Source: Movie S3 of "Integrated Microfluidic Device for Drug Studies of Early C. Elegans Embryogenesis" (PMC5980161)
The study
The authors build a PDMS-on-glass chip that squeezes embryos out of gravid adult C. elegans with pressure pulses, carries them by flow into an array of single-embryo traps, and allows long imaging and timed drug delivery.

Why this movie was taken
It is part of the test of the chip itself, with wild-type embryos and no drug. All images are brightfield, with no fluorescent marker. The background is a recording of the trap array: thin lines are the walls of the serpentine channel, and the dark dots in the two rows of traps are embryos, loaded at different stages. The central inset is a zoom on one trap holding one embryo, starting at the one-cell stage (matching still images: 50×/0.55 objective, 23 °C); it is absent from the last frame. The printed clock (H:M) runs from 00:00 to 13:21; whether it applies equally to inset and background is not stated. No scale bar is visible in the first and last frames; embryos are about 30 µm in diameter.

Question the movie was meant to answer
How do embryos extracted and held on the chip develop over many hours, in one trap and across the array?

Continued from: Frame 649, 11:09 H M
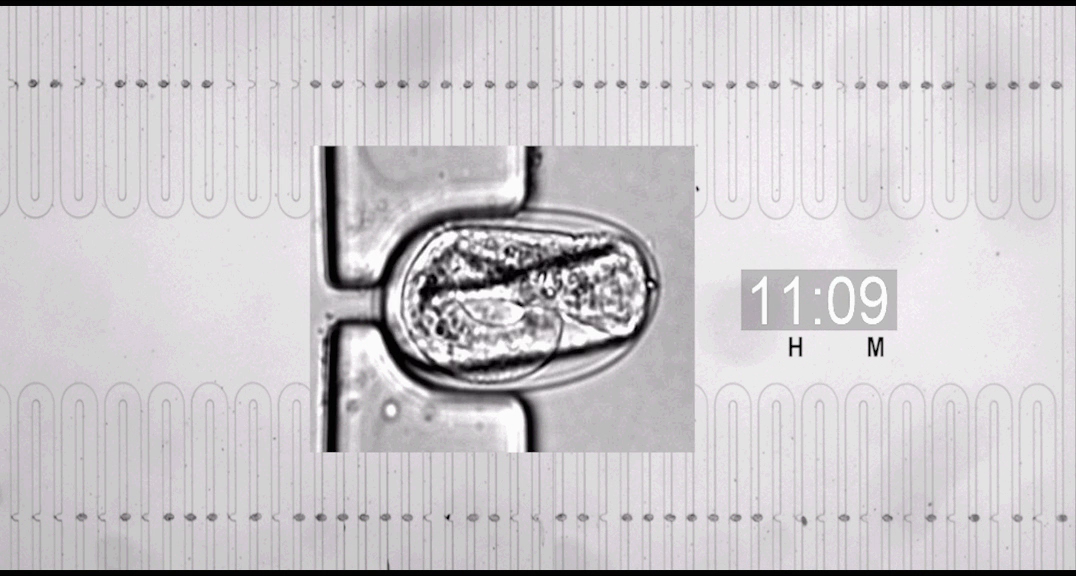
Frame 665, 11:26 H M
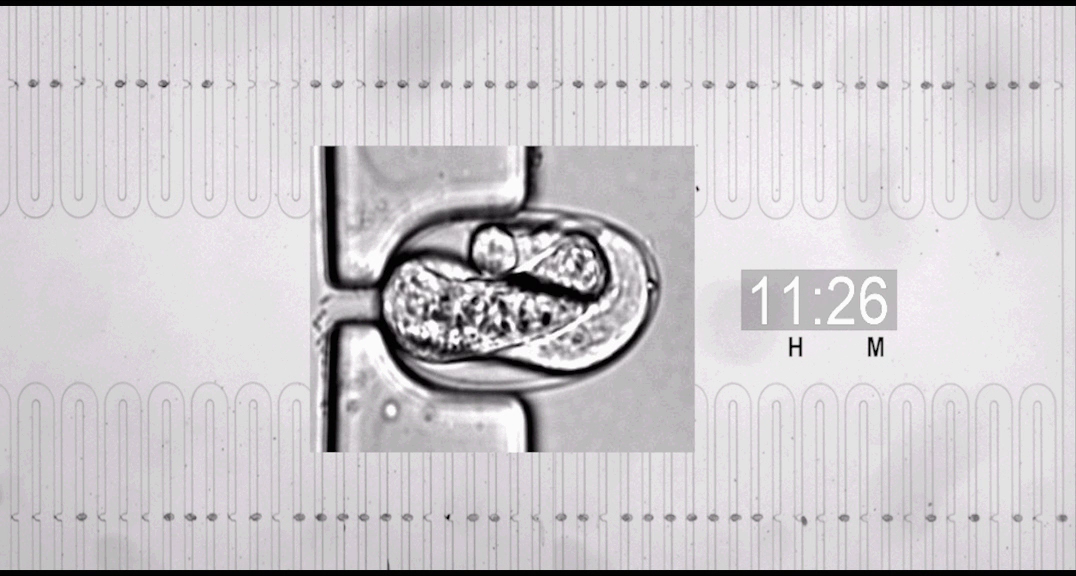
The embryo is still refolding, probably by body-wall muscle contraction, but this time one part of the body holds its place while the rest moves. At 11:17 two broad limbs cross near the open end; by 11:26 a smooth, granule-poor length sweeps round that end instead, with a blunt, granular limb tucked inside its bend. A broad, coarse limb stays by the trap's neck throughout. The small round profile on one flank keeps nearly the same position in both poses, so it is probably a body end or a limb seen end-on rather than a fluid gap.

The coarse and pale lengths both have crisp outlines at 11:26, strengthening the view that yolk-rich gut and a clearer body region differ in content, though which end is pale remains unresolved.

No further lengthening can be measured, and the shell remains closed. Five more traps have emptied since 11:17, four in the upper row and one in the lower, extending the staggered losses without showing a hatching larva.

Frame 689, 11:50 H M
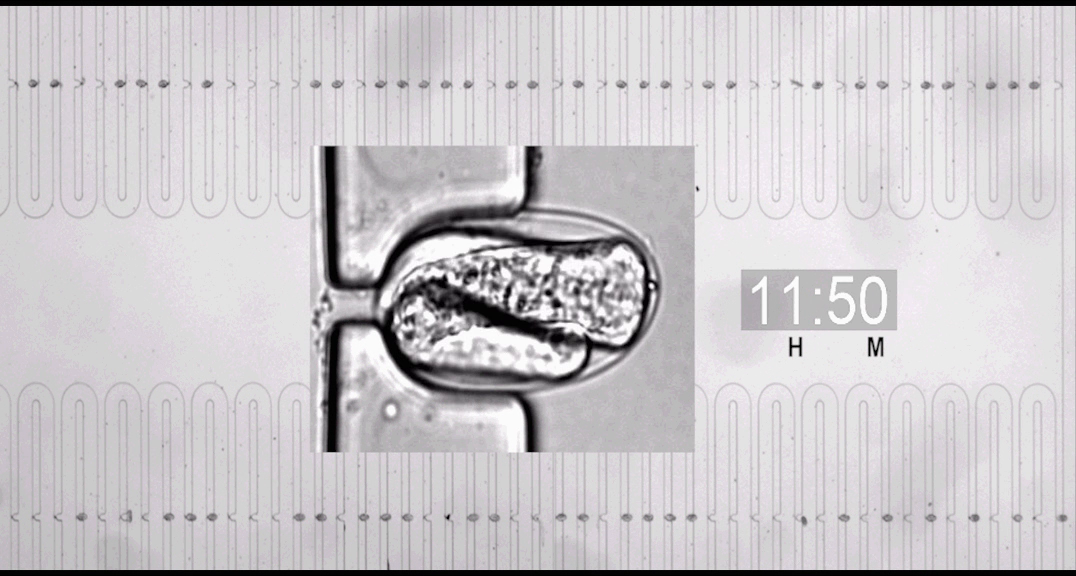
The embryo is still bending and rolling, probably under body-wall muscle power, and one pose now lets much of its folded length be followed. At 11:34 several limbs cross and a small round profile sits at the open end. By 11:42 a pale length curves round the neck end, becomes coarse along one flank, turns at the open end and doubles back. That route spans roughly two shell lengths, with more body probably hidden beneath, which fits a nearly three-fold embryo. The pale-to-coarse change within what looks like one limb supports regional contents, probably yolk-rich gut beside a clearer body end.

By 11:50 a broad granular limb presses against the open end and a paler, blunt one lies along the opposite flank. The limb and round profile that seemed anchored at 11:26 were therefore only briefly still. The shell stays closed.

The array probably catches a hatching. At 11:42 a thin band stretches between two neighbouring lower-row embryos, about as slim as a larva should be, and by 11:50 the band and both embryos are gone. It is the first sign that a loss is a worm leaving its shell, although whose body it is cannot be told. More traps have emptied in both rows. By 11:50 a dark object has also lodged crosswise at a trap that had been empty at 11:26, so whatever drifts in the flow can catch there.

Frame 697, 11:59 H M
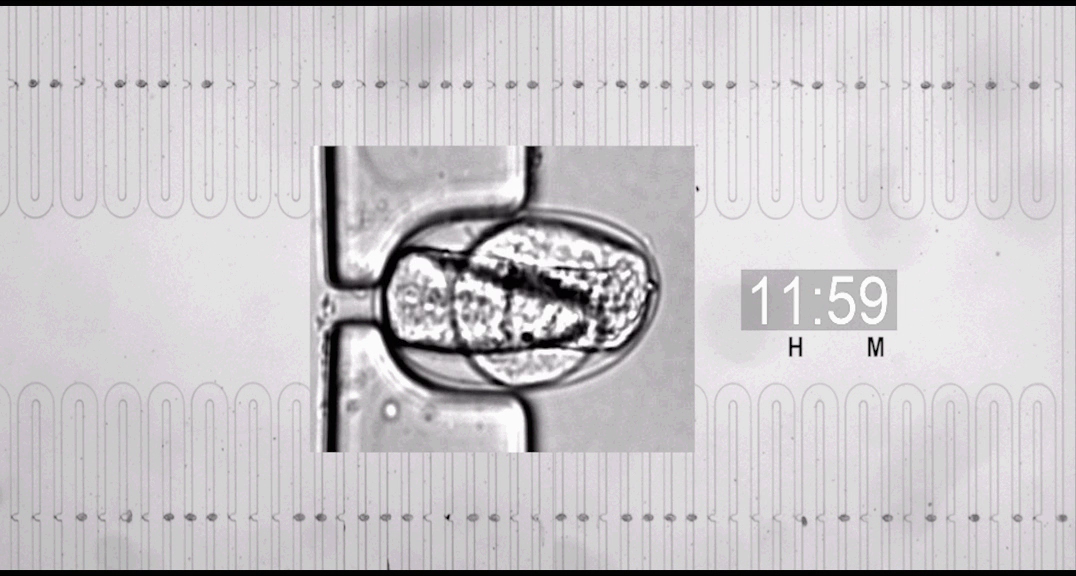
The embryo has rolled and refolded again within nine printed minutes, most likely by body-wall muscle contraction. The two lengths that lay side by side at 11:50 have given way to a broad limb running from the trap's neck toward the open end, with another passing across it at a different depth and bulging out on both flanks. The dark cross-lines on the long limb are therefore probably edges of the crossing body, not segments or furrows. Clear fluid beside the neck end shows where the body has pulled away from the shell, but the overlap hides any gain in length.

The shell remains closed, so the embryo has not hatched.

Four upper-row traps have emptied while their immediate neighbours still hold embryos, and the lower row shows no clear change. Such scattered loss under shared flow favours individual hatching over a general washout, although loosely seated embryos could also be lost singly and no larva is visible.

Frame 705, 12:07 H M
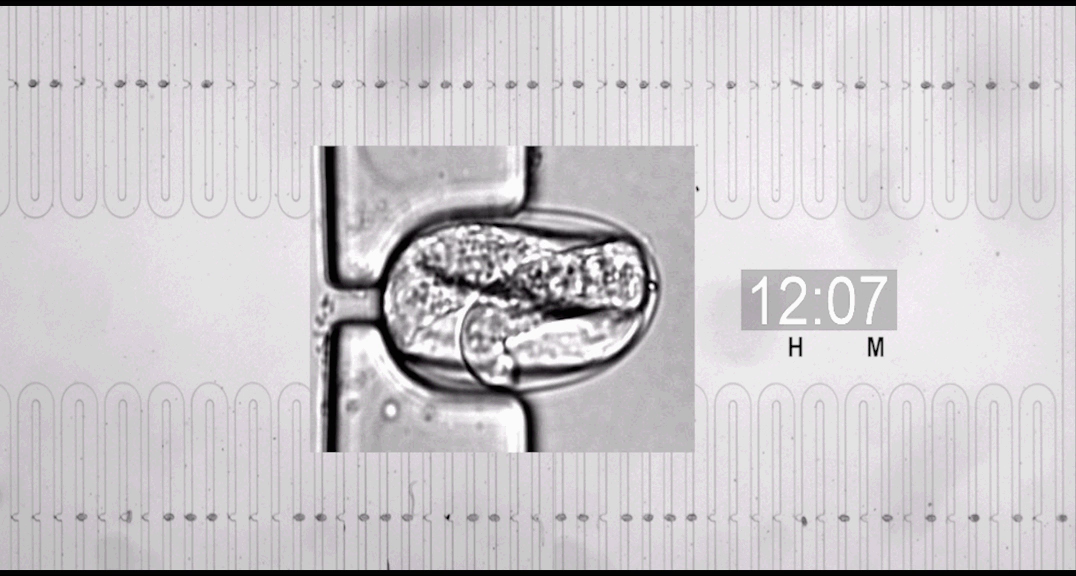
The embryo is still refolding, probably by body-wall muscle contraction, while in the array a neighbour has probably just hatched. The limb crossing at mid-shell at 11:59 is gone. A coarse, granular length, probably containing gut, now runs obliquely to the open end, with a paler length along the opposite flank. Between them lies a smooth, rounded profile with a crisp edge, either a body end or a tight bend. The shell remains closed, and overlap again hides any gain in length.

A thin, curved object has appeared in the serpentine channel just above the lower traps. It is roughly three times as long as an embryo and much slimmer, as expected of a first-stage larva whose folded body has straightened. It is the best evidence so far that hatching, rather than washout, explains at least some emptied traps. Its source is uncertain: one upper trap has emptied, but no loss is clear beside the object, and flow or swimming could have brought it there.

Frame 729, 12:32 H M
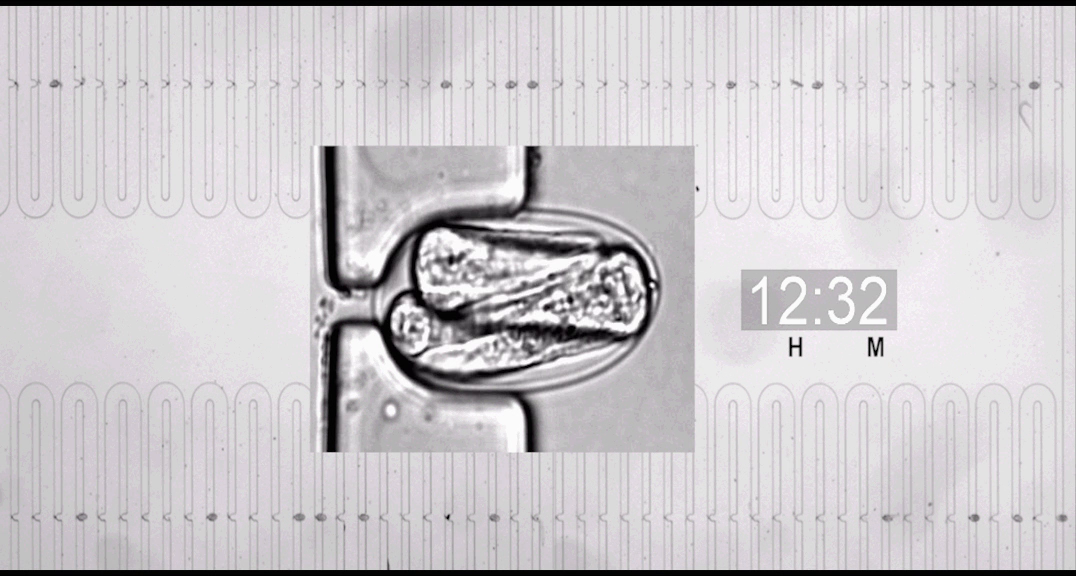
Some neighbours have probably hatched, while the focal embryo keeps refolding inside its shell. Five traps empty between 12:07 and 12:15, then 20 of the remaining 42 by 12:23, in both rows, with five more by 12:32. A cohort of similar age could hatch together, but the 12:15–12:23 interval looks mechanically disturbed too. One of the eight pale eggs that had shrunk at 02:12 leaves in it, and so do the object lodged beside a trap since 06:45 and the one that caught at a trap by 11:50. None of these is likely to have hatched just then, so a flow pulse, or bodies bumping through the channel, probably cleared loose material. How many of the 20 losses were hatching cannot be said. The larva seen at 12:07 has left by 12:15, and a second hooked, larva-like body appears below the upper row at 12:32, so hatching continues for at least some.

The focal body probably still moves by muscle contraction: crossing limbs at 12:15 give way to a sinuous coil at 12:23, then lengthwise folds at 12:32. Its small round profile beside the neck, with granular contents, is probably a body end or a limb seen end-on. Fluid separates the body from the intact shell there.

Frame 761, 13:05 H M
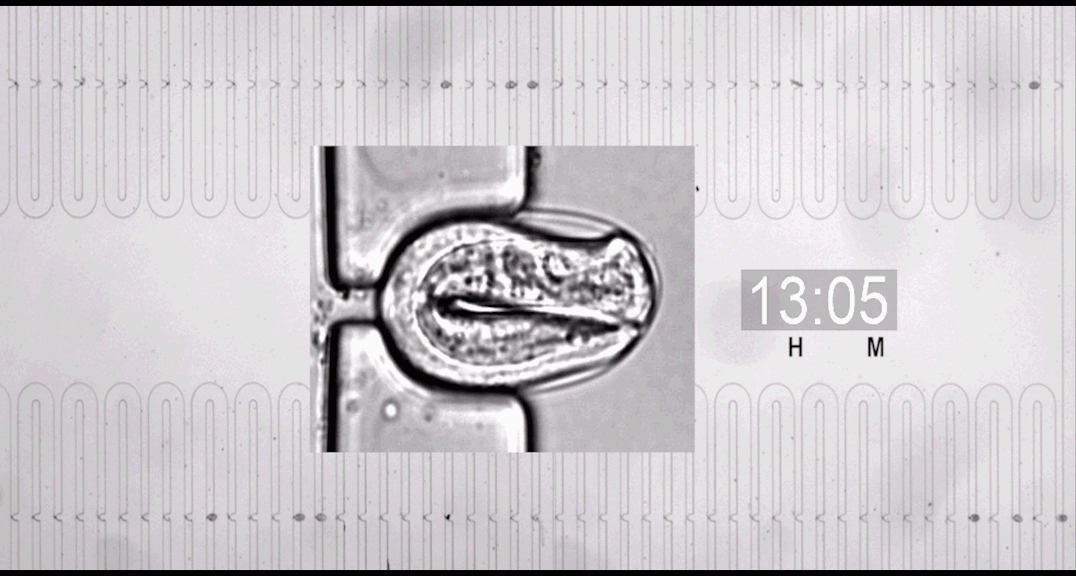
Neighbouring embryos are still hatching, while the focal embryo keeps refolding, probably by body-wall muscle contraction, at close to three-fold length. Five traps empty by 12:40, and two thin, hooked bodies appear in the channel, one by each row. Both are gone by 12:48, when another faint curved one lies in a lower loop. Repeated larva-like bodies as traps empty strengthen hatching over washout of intact embryos. Losses then slow to one by 12:48 and one by 13:05, leaving ten. Seven of these are the pale eggs that shrank and re-swelled with the medium earlier, so they are probably unfertilised or damaged rather than young. The other three started dark and paled like the neighbours that left, so they probably developed and are late or arrested.

The focal body crosses itself at 12:40, lies as a broad loop over another limb by 12:48, and by 12:56 bends around the neck end. That bend persists at 13:05 although the crossing limbs have opened into two lengthwise arms with a fluid cleft between them. A pale band follows its outer curve around a coarse core. This could be body wall around yolk-rich gut, or one limb nested outside another, so pale and coarse areas need not be different body regions, as I proposed earlier. The shell remains closed.

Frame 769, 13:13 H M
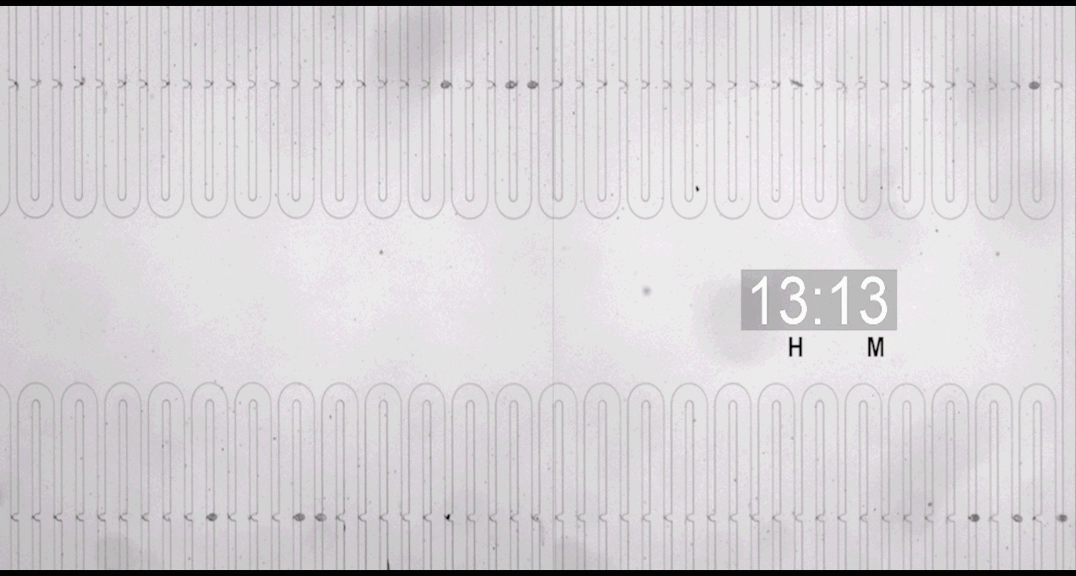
No further embryo leaves the array in these eight printed minutes: the same ten sit in their traps at 13:05 and 13:13, and no new larva-like body is visible, even in the channel loops the inset had covered. This fits the slowdown after the 12:15–12:23 burst.

The ten are of two kinds. Seven have been pale since the start and behaved as leaky eggs at 02:12 and 04:32, so they will probably never hatch. The other three, one in the upper row and two in the lower, darkened and paled like developing embryos and cannot be staged at this scale. At about 23 °C, a one-cell embryo normally hatches after roughly 11–13 hours. If the clock and that temperature apply to the array, even embryos loaded that young should be hatching about now, so these three are slow, arrested or dead.

The focal embryo's zoom has been removed. It was last seen folded at close to three-fold length inside a closed shell. The authors describe the sequence as running to hatching, so the zoom probably ends because that embryo left between frames, but its exit is not shown.

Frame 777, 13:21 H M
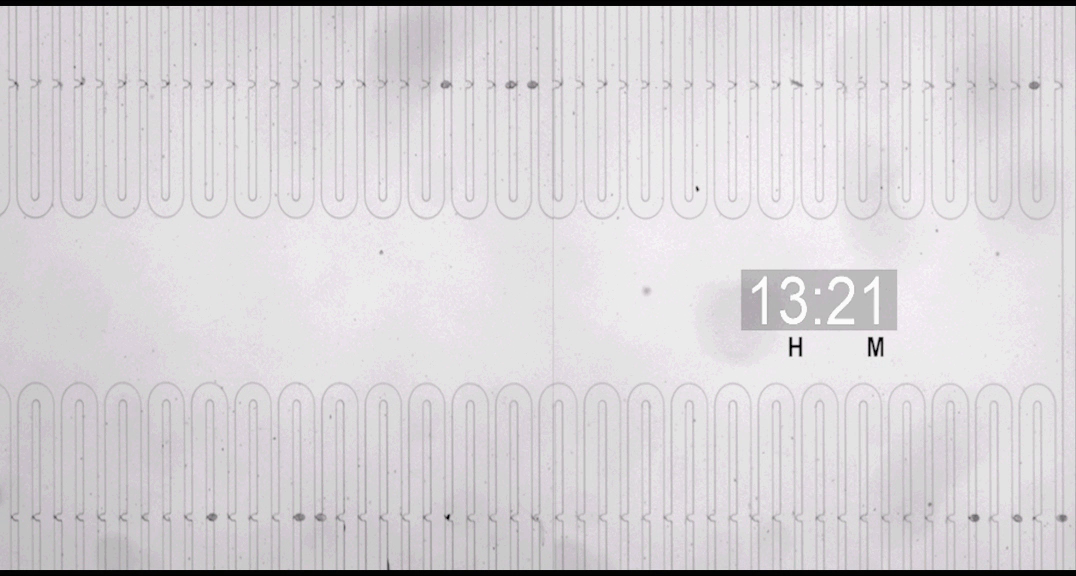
The remaining eggs have not visibly changed: the same ten, four in the upper row and six in the lower, stay in their traps from 13:13 to the end, and no larva-like body appears in the channels. None leaving in 16 minutes could be chance, because losses had already slowed to about one per 8–17 minutes.

The contrast between those that left and those that stayed supports hatching as the main cause of the losses. Of eight pale, leaky eggs, seven are still here, whereas of 68 darker embryos, which kept their volume when the eight shrank, only three are. Indiscriminate washout should have taken both kinds alike. The authors' own table for such assays reports 143 of 151 fertilised embryos hatching and none of eight unfertilised eggs, which agrees. The three dark-starting holdouts remain unresolved: at this scale a living late embryo, a slow one and a dead one would look alike.

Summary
The *C. elegans* embryo develops from maternal yolk inside its eggshell, so it needs little beyond oxygen and a suitable temperature. The focal zygote divides unequally by 00:49, probably into AB and P1. The larger cell divides first, by 02:53, and its sister by 03:10, as PAR-driven asymmetry predicts. Cleavage without growth yields many small cells by 05:14 and a compact mass by 07:01; gastrulation probably overlaps but is not resolved. A notch is clear from 07:34 and deepens to 08:07, then the body slims and folds, as expected when epidermal actomyosin squeezes the embryo longer. From about 09:38 its pose changes in every view, most likely through body-wall muscle contraction, and by 10:44 it is close to three-fold. It is still in its closed shell when last seen at 13:05. Around it, 66 of 76 traps empty, the first at about 08:57 and the most between 12:15 and 12:23. A probable larva spans two traps at 11:42, and larva-like bodies lie in the channel at 12:07, 12:32, 12:40 and 12:48. Ten eggs remain at 13:21.

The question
Largely answered. The single-trap view clearly shows an extracted zygote progressing through ordered cleavage, morphogenesis and vigorous movement in one trap (00:00, 02:53–03:10, 08:07, 10:44), but not its hatching, which the authors' legend says follows. Its tempo cannot be judged: the two-cell stage lasts about two printed hours, against about 14 minutes in the authors' on-chip control movie, while later divisions appear within about 17 minutes, so the clock probably does not time the inset reliably. Across the array, 65 of 68 dark embryos leave but only one of eight pale eggs. That selectivity and the larva-like bodies point to hatching as the main cause, in line with the authors' table (143 of 151 fertilised embryos hatched). Few exits can be tied to a trap, and some washout is likely.

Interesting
First, the eight pale eggs shrink and darken together between 02:04 and 02:12, then recover between 04:24 and 04:32, while their 68 neighbours keep their volume. Barrier-defective embryos are known to shrink in hypertonic buffer (PMC5603424), so these are probably unfertilised or damaged eggs sensing a change of medium. Confidence is high that they respond as a group and moderate in the osmotic cause, since the medium is not recorded. A dye test of permeability during a controlled osmotic step would check it and could serve as an early viability score.

Second, 20 of the remaining 42 vanish between 12:15 and 12:23. Similar ages could explain this, but a pale egg and two objects lodged at traps leave in the same interval, so a mechanical disturbance probably contributed. Confidence in purely synchronous hatching is low. Recording flow and imaging each trap every minute would separate these.

Third, granule-rich and clear lengths appear within the folded body (10:28, 11:42), suggesting yolk-rich gut beside a clearer head or tail. Confidence is moderate, because overlap and focus interfere. Gut and pharynx reporters with optical sections would test it.

